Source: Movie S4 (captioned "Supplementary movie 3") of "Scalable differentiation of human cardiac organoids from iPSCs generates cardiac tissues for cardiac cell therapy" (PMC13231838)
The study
The authors differentiate human induced pluripotent stem cells (line NP0040-8) into cardiac organoids in 96-well plates or stirred bioreactors, and examine their composition, electrophysiology and use in a pig infarction model.

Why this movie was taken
Organoids were shipped for 48 h without freezing, kept in maturation medium at 37 °C for 24-48 h, then tested on a high-density microelectrode array (64 × 64 electrodes, 60 µm pitch, 3.8 × 3.8 mm). The label reads "Control", i.e. no drug added; recordings were at 37 °C. The methods give 30-day organoids; the age of this one is not certain. Left: voltage traces (±500 µV) from three electrodes (red, cyan, green) with a time axis in mm:ss.ff and a shaded time band. Right: organoid on the chip, with the three electrodes marked and an activity map overlaid; coloured squares give peak-to-peak signal (scale 0 to 344 µV, purple to yellow). Playback is 0.10x; about 2 s of recording is covered. No dye is used. The organoid picture may be a still.

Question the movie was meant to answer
What electrical signals, if any, are recorded without drug, and how are they distributed over electrodes and time?

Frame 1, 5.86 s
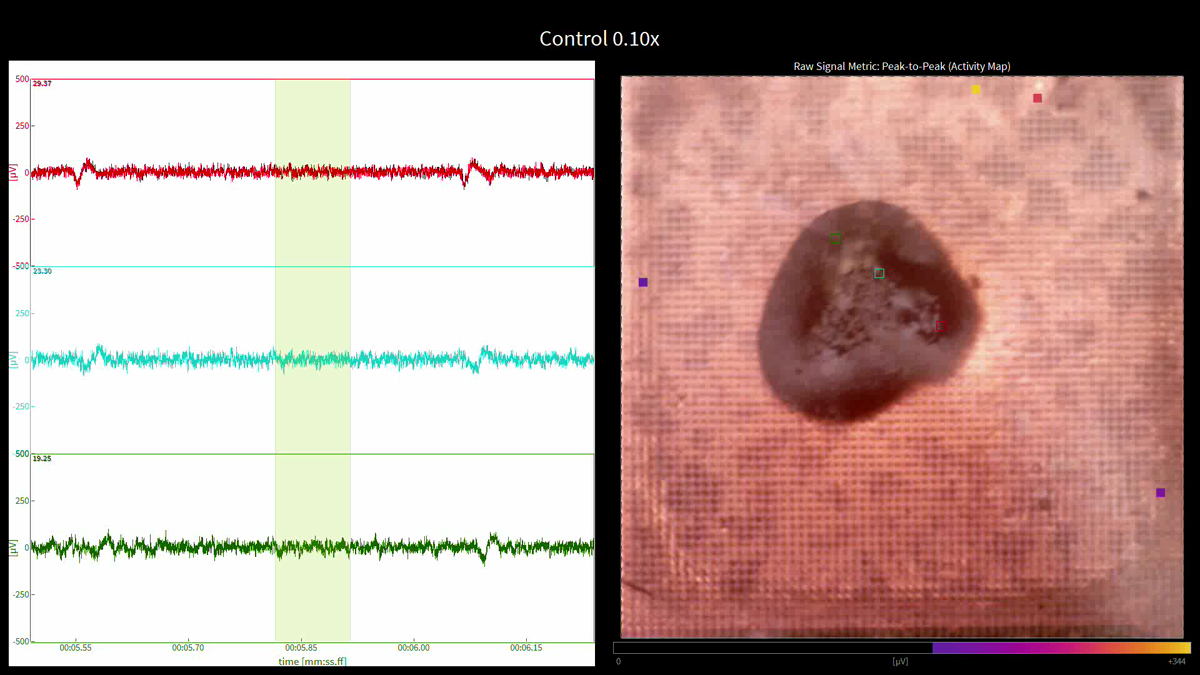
The organoid, a 1.5 mm clump of tissue grown from human induced pluripotent stem cells, is resting electrically between two beats. Its cardiomyocytes cannot be told apart from other cell types here. In cardiac tissue generally, pacemaker-like cells depolarise spontaneously, sodium and calcium channels open, and current passing through gap junctions brings neighbours to threshold, so excitation spreads as a wave. Electrodes beneath the tissue sense the extracellular field, typically as a sharp deflection when local membranes depolarise. This drug-free recording asks whether, after 48 h of shipping, the tissue still fires on its own and how activity spreads.

Within the shaded 0.1 s (about 5.82-5.92 s), all three sites stay at baseline noise. Small biphasic deflections, up to roughly 150 µV, flank this pause near 5.55 and 6.07 s, an interval of about 0.5 s or near 120 per minute if it repeats. The later event reaches the red electrode first, then cyan, then green, about 25 ms across 0.9 mm. That order suggests conduction through coupled cells at an apparent few cm/s, though three sites cannot locate the origin. The few map squares lie off the organoid, so they are probably electrode noise.

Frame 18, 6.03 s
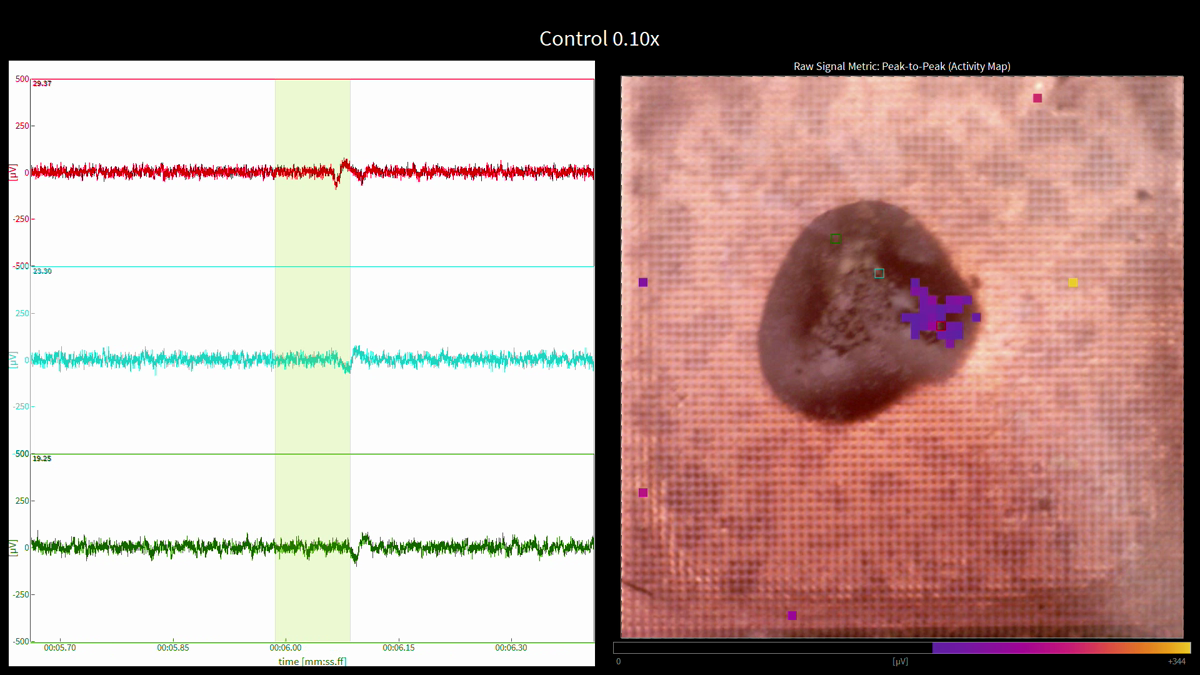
A beat is now breaking the rest, and the cardiomyocytes in the organoid's lobe around the red electrode are among the first to fire. About 30 neighbouring electrodes, spanning roughly 0.5 mm, rise above the map's display threshold (about 190 µV) together, where none had before. The shaded window has just taken in the red deflection (trough near 6.07 s) but only the start of cyan's and none of green's (near 6.09 s). A contiguous patch under tissue fits many coupled cells depolarising nearly together, probably by sodium and calcium influx passed on through gap junctions.

The patch may lie near a pacemaker-like focus, but activity could also have entered from tissue above the chip. Unlit areas are not necessarily silent: cyan's signal is incomplete and weak signals are hidden. The isolated off-organoid squares flickered even during rest, supporting the noise reading.

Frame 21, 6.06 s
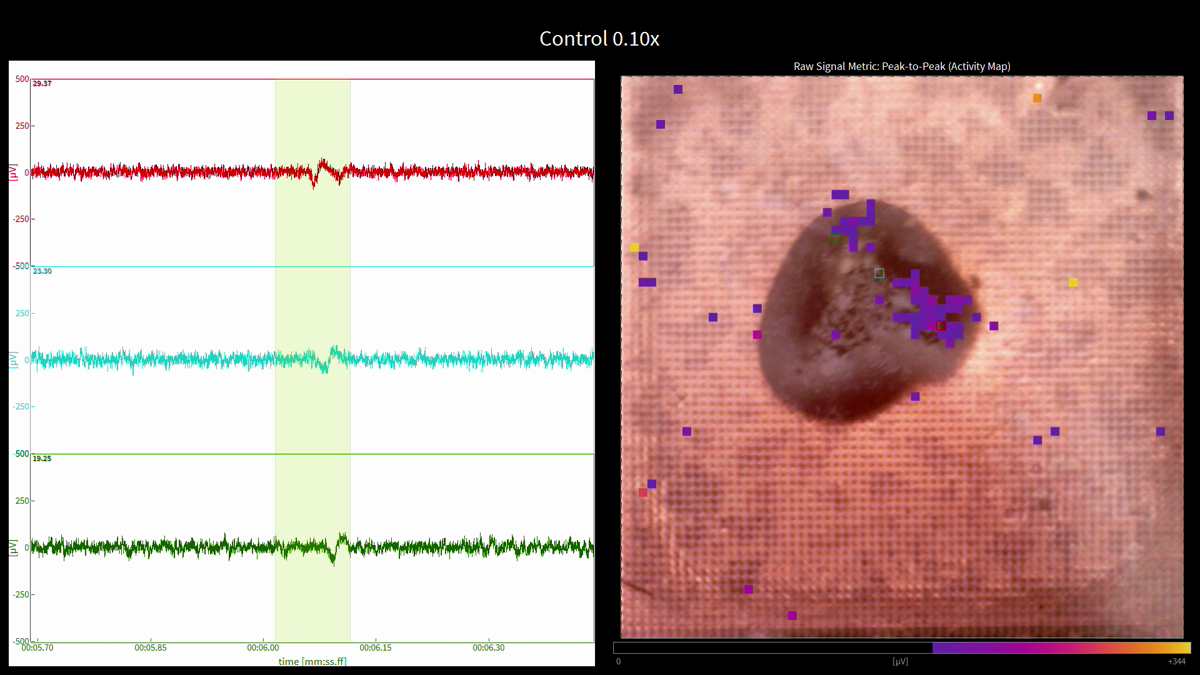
The excitation has now reached the organoid's far lobe. Cardiomyocytes near the green electrode fire about 25 ms after those around red, and a second patch of roughly a dozen electrodes appears there, starting from a single one. The first patch gains a few electrodes toward cyan. It stays lit because the 0.1 s window still contains its deflection, not because those cells are still firing.

Most tissue between the patches remains unlit, yet cyan fires at an intermediate time with a deflection too small for the display threshold. This favours one wave relayed through gap-junction-coupled cells over two independent pacemakers, although a path through tissue above the chip is possible. The apparent 3-4 cm/s is within the few cm/s mapped in another iPSC-derived cardiac organoid (PMC11838751), but adult human ventricle conducts at about 46-60 cm/s (PMC5705709, PMC7016801); immature coupling, low sodium current or a winding route could explain the slowness.

Scattered squares multiply off the organoid in the same 20 ms, probably from a brief chip-wide disturbance. It may have lifted some far-lobe electrodes over the threshold, so the size of the second patch is uncertain, but a compact dozen is far denser than the squares on bare chip.

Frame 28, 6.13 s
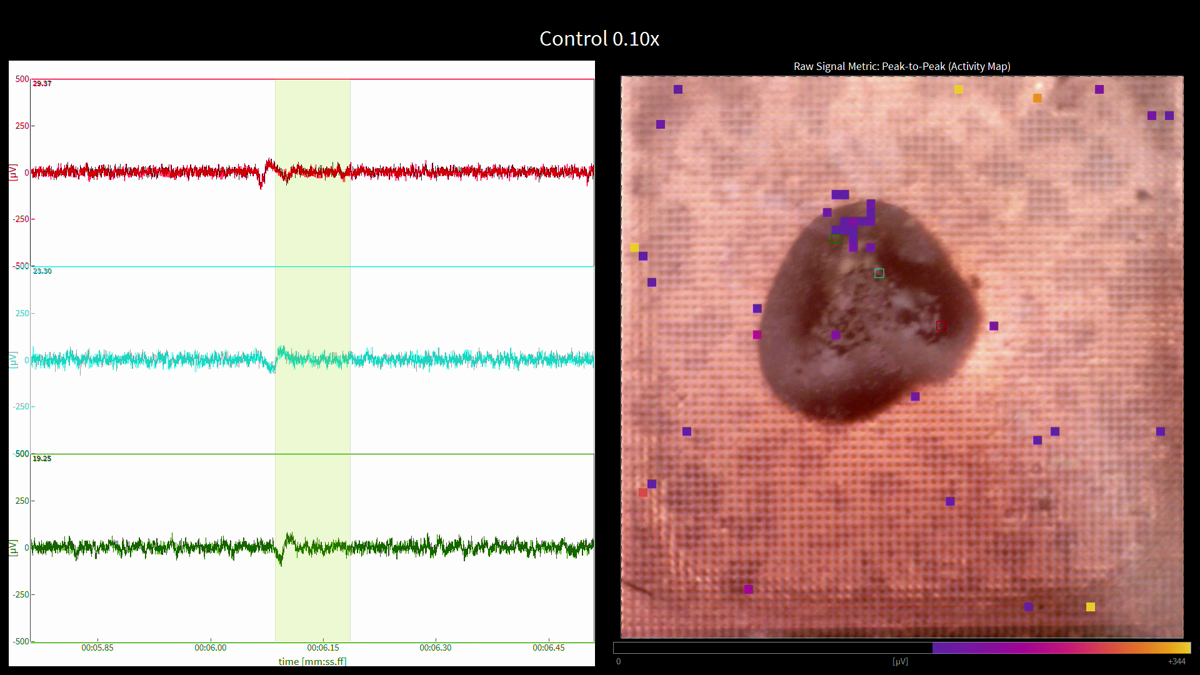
The upstroke phase of this beat is over at all three marked sites: by about 6.13 s their traces are back at baseline, and they stay flat to about 6.5 s. Flat does not mean repolarised. In cardiomyocytes generally, calcium entry holds the membrane depolarised for hundreds of milliseconds, making a steady plateau that extracellular electrodes barely register. These cells are probably still in it and refractory, which would stop the wave from re-exciting the lobe around red. No clear repolarisation wave is visible, perhaps because filtering removes it.

Most of the patch around red goes dark between 6.11 and 6.12 s, as the window passes its deflections, so most of those cells fired within roughly 10 ms of each other across 0.5 mm. That is about 5 cm/s, only a little faster than the 0.9 mm in 25 ms between red and green, so it does not show that coupling inside the lobe is unusually good. Among the last squares are two on the side toward cyan, weakly supporting spread that way. The green patch remains because its trough, near 6.09 s, is still inside the window, confirming that this lobe fired later.

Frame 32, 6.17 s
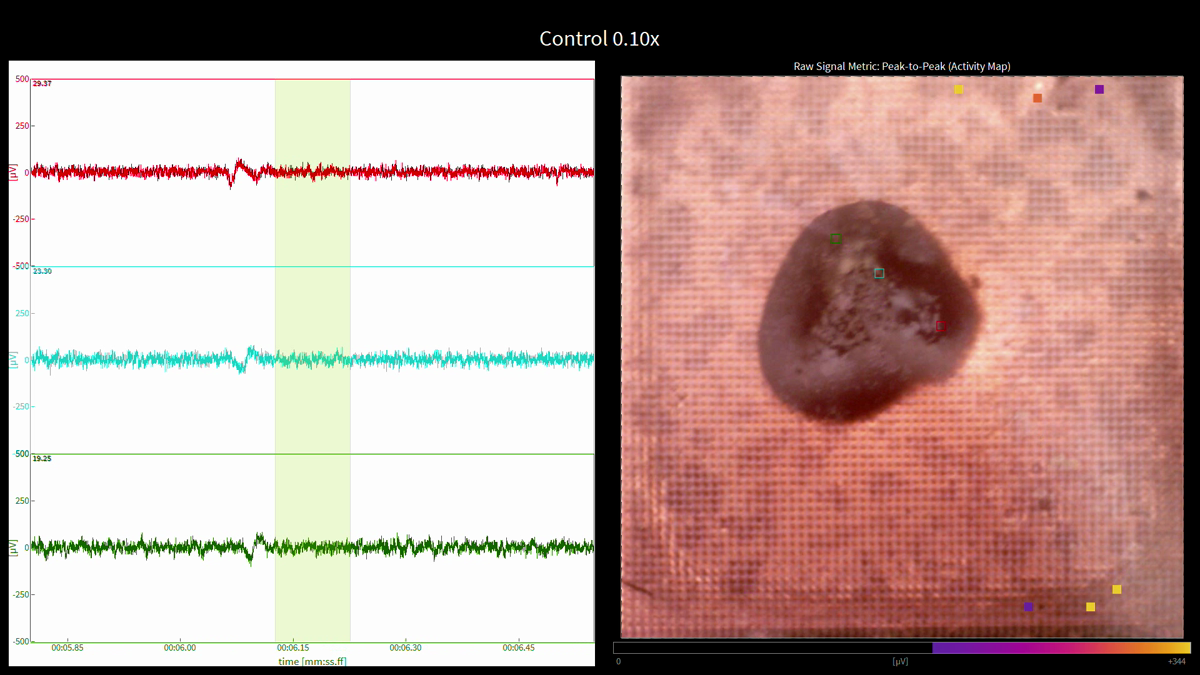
The beat's depolarisation has finished in both lobes, and no electrode under the organoid now shows above-threshold activity. The cardiomyocytes near green drop out almost together, between 6.13 and 6.14 s, about 20 ms after the red lobe did, so the lag seen on three traces holds for whole groups of cells. The delay builds up evenly along the way rather than at one barrier: cyan, 0.54 mm from red, fires 13 ms after it, and green, another 0.37 mm on, about 11 ms after cyan. That fits one slow wave through uniformly poorly coupled or immature tissue better than two fast lobes joined by a slow bridge. About 0.1 s after firing, these cells are probably still depolarised, with calcium driving contraction, but the organoid picture is a still and cannot show movement.

Most remaining isolated squares, on and off the organoid, vanish together between 6.14 and 6.15 s, one step after the green patch. A wave would clear in sequence, so these probably record one chip-wide electrical glitch near 6.10 s, when red's trace also has an unusually deep second dip. The few persistent squares lie at the chip's edge, away from tissue.

Red shows a tiny spike near 6.50 s, but cyan and green do not follow within 40 ms, so it is probably noise or a local event rather than a propagated beat.

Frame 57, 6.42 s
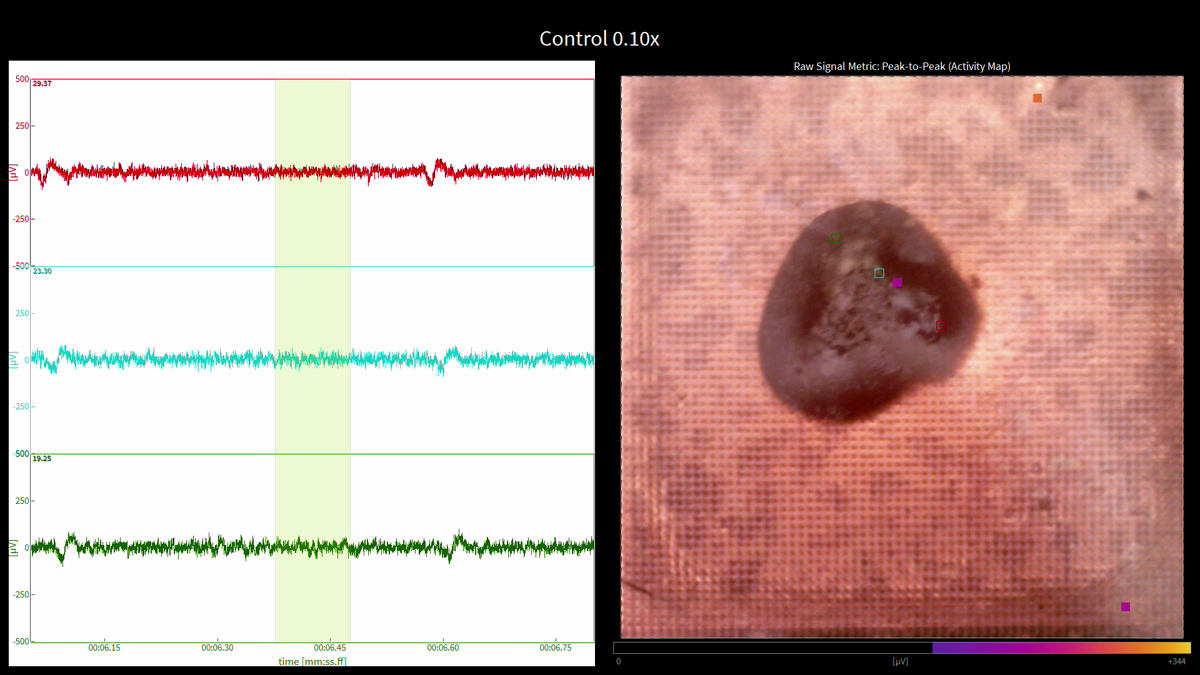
The organoid is between beats again: its cardiomyocytes are probably repolarising, then drifting back toward threshold, and no patch of tissue fires during this interval. In pacemaker-like cells generally, potassium efflux ends the plateau, then HCN current and calcium cycling drive the slow return; such gradual changes are nearly invisible to these electrodes.

The traces already show the next beat ahead of the shaded window, with troughs near 6.58 s at red, 6.60 s at cyan and 6.61 s at green. It follows the last by about 0.51 s at every site, confirming a rate near 117 per minute, and repeats the order and roughly 25 ms lag. One-to-one firing with a preserved delay strengthens the case for a single dominant pacemaker and a stable route, though the origin remains unlocated.

One electrode near cyan crosses the threshold alone while cyan stays flat, so it is probably noise.

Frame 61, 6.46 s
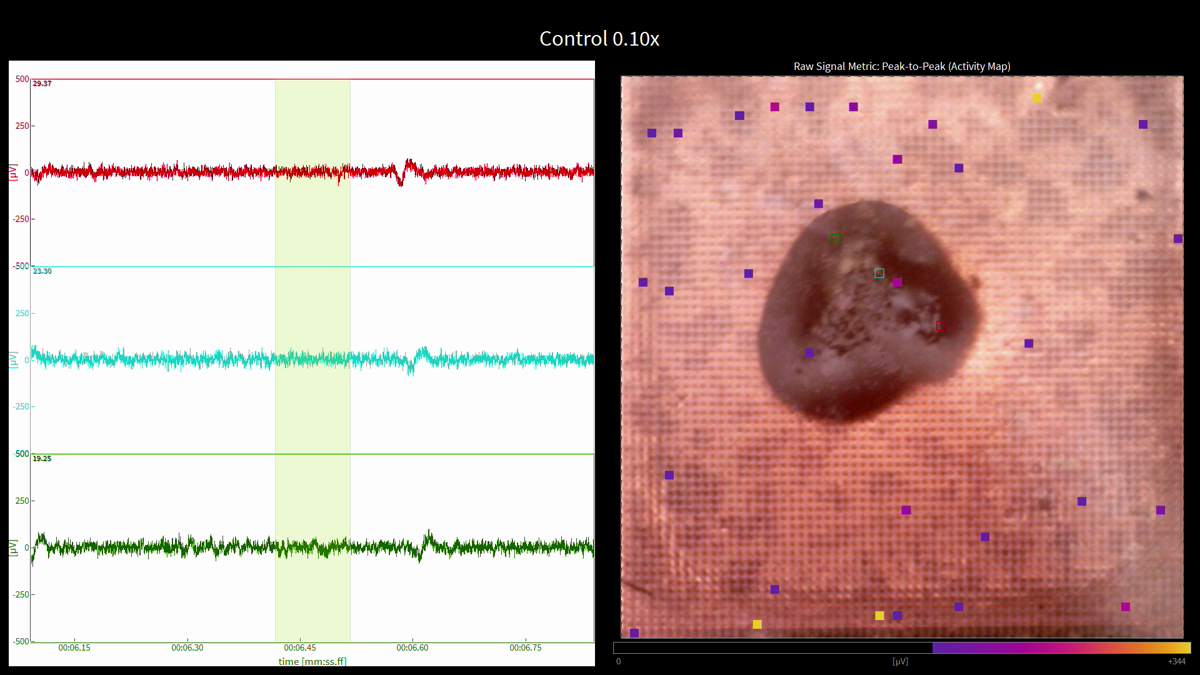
The organoid stays in its pause between beats: no contiguous patch of cardiomyocytes fires, and the traces show no beat before red's trough near 6.58 s. The pacemaker-like cells are probably still drifting toward threshold, a change too slow for these electrodes to register.

Nearly thirty electrodes cross the threshold within roughly 30 ms, but nearly all lie on bare chip, and only one new square falls under the organoid. They appear as the window reaches about 6.50 s, exactly where red has its tiny spike. That spike is therefore probably part of a chip-wide electrical disturbance, not the local tissue event I left open.

A similar burst came near 6.10 s, shortly after red fired, whereas this one precedes red's next deflection by about 80 ms. Their spacing of roughly 0.4 s also differs from the 0.51 s beat, so neither excitation nor contraction-linked movement explains them well.

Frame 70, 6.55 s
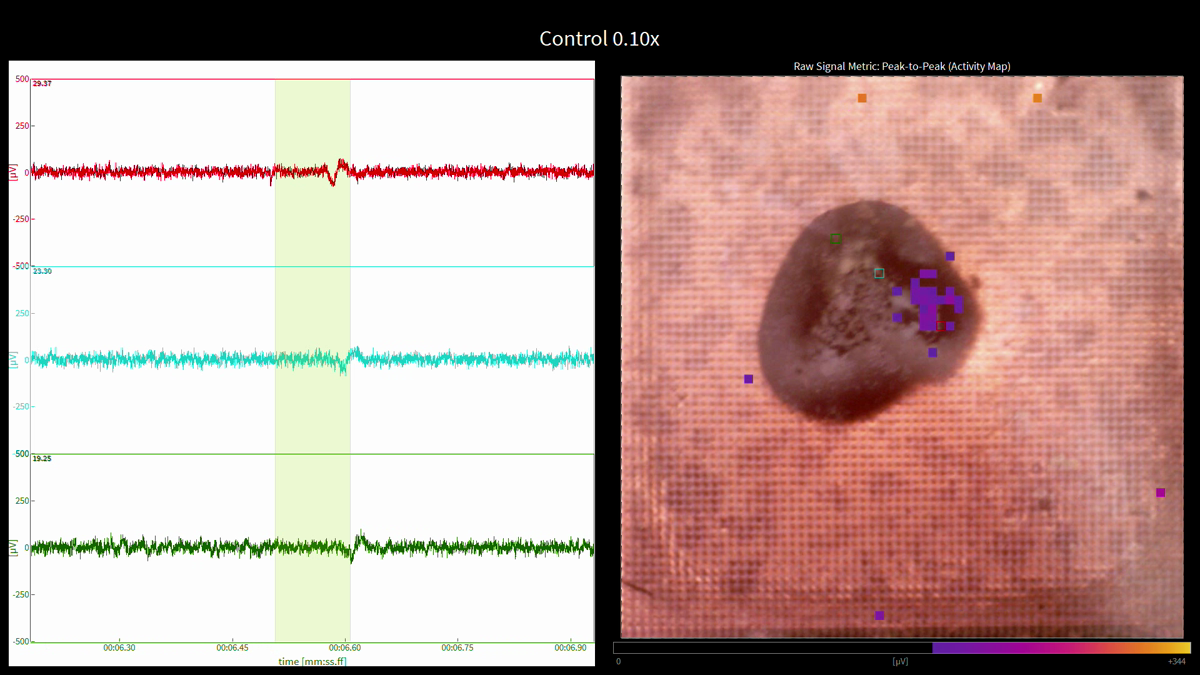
The organoid's next spontaneous beat has begun, and the cardiomyocytes around red again lead. About 25 electrodes there rise above threshold as the window takes in red's trough near 6.58 s. Most of them also lit one beat earlier, while the green lobe stays dark because its trough, near 6.61 s, is only now entering the window. The repeat shows that this early-firing group is stable, probably because one pacemaker region drives it through the same gap-junction route.

The patch's recurring outline may also reflect where tissue touches the chip closely, so it does not by itself mark the pacemaker. A few electrodes join on the side toward cyan within about 15 ms, which fits spread that way. However, peak-to-peak values also rise as the window adds each deflection's positive phase.

Most off-organoid squares vanish together as the window leaves 6.50 s, supporting a brief chip-wide disturbance there, separate from this beat.

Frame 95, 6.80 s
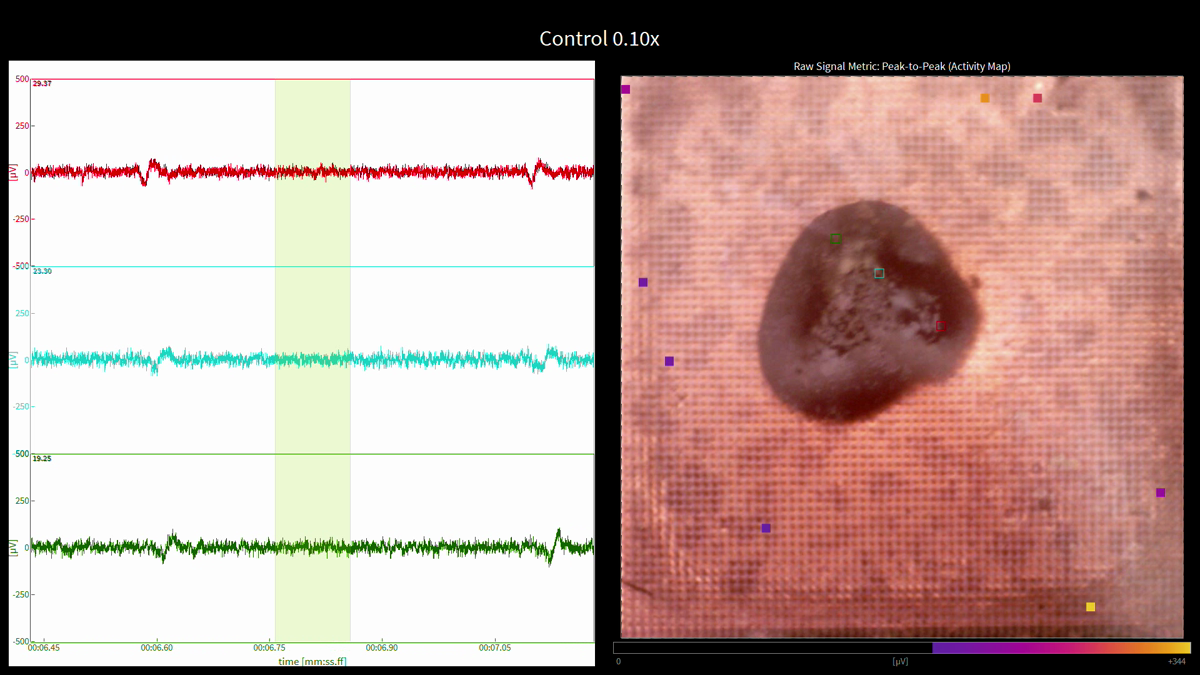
The organoid completes this beat and returns to its electrical pause. No electrode beneath it stays above threshold by 6.68 s, while its cardiomyocytes are probably passing from plateau to repolarisation. As the red patch clears, the outer cells nearest the organoid's edge drop out first and about ten electrodes toward cyan persist, so those cells probably fired later. This supports spread inward from the edge better than the few late squares of the previous beat did.

The far lobe fires too, since green's deflection is as large as before, yet only about three nearby electrodes light. The dozen seen last beat may therefore have been lifted over the threshold by the chip-wide disturbance near 6.10 s. They nevertheless cleared with green's trough, one step before the squares on bare chip, so that lobe did fire late.

The traces already show the next beat, at 7.10, 7.11 and 7.12 s for red, cyan and green. Another interval of about 0.51 s with the same order and lag fits a steady dominant pacemaker and intact conduction.

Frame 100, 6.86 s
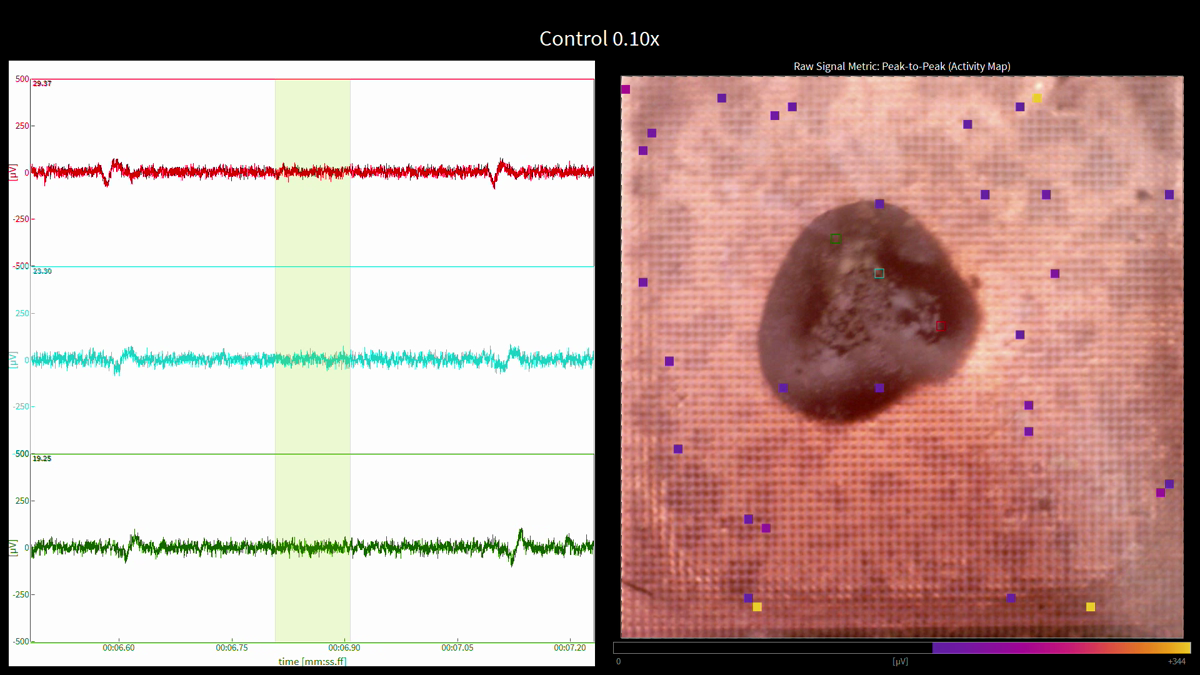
The organoid stays in its pause, about a quarter to a third of a second after its last beat, and no contiguous group of cardiomyocytes fires. All three marked sites remain at baseline through about 6.91 s. The cells are probably completing repolarisation or starting the slow drift back to threshold, but neither is resolved here.

About twenty electrodes cross the threshold together as the window reaches roughly 6.90 s. They are scattered across the 3.8 mm chip, mostly on bare surface, with only three isolated ones under tissue or at its edge. A wave taking 25 ms to cross 0.9 mm of tissue could not produce this.

With the bursts near 6.10 and 6.50 s, this makes a rhythm of about 0.4 s that slips against the 0.51 s beat: roughly 30, 430 and 320 ms after red's preceding trough. Repolarisation or contraction should keep a fixed delay after each beat, so periodic electrical interference is the better explanation.

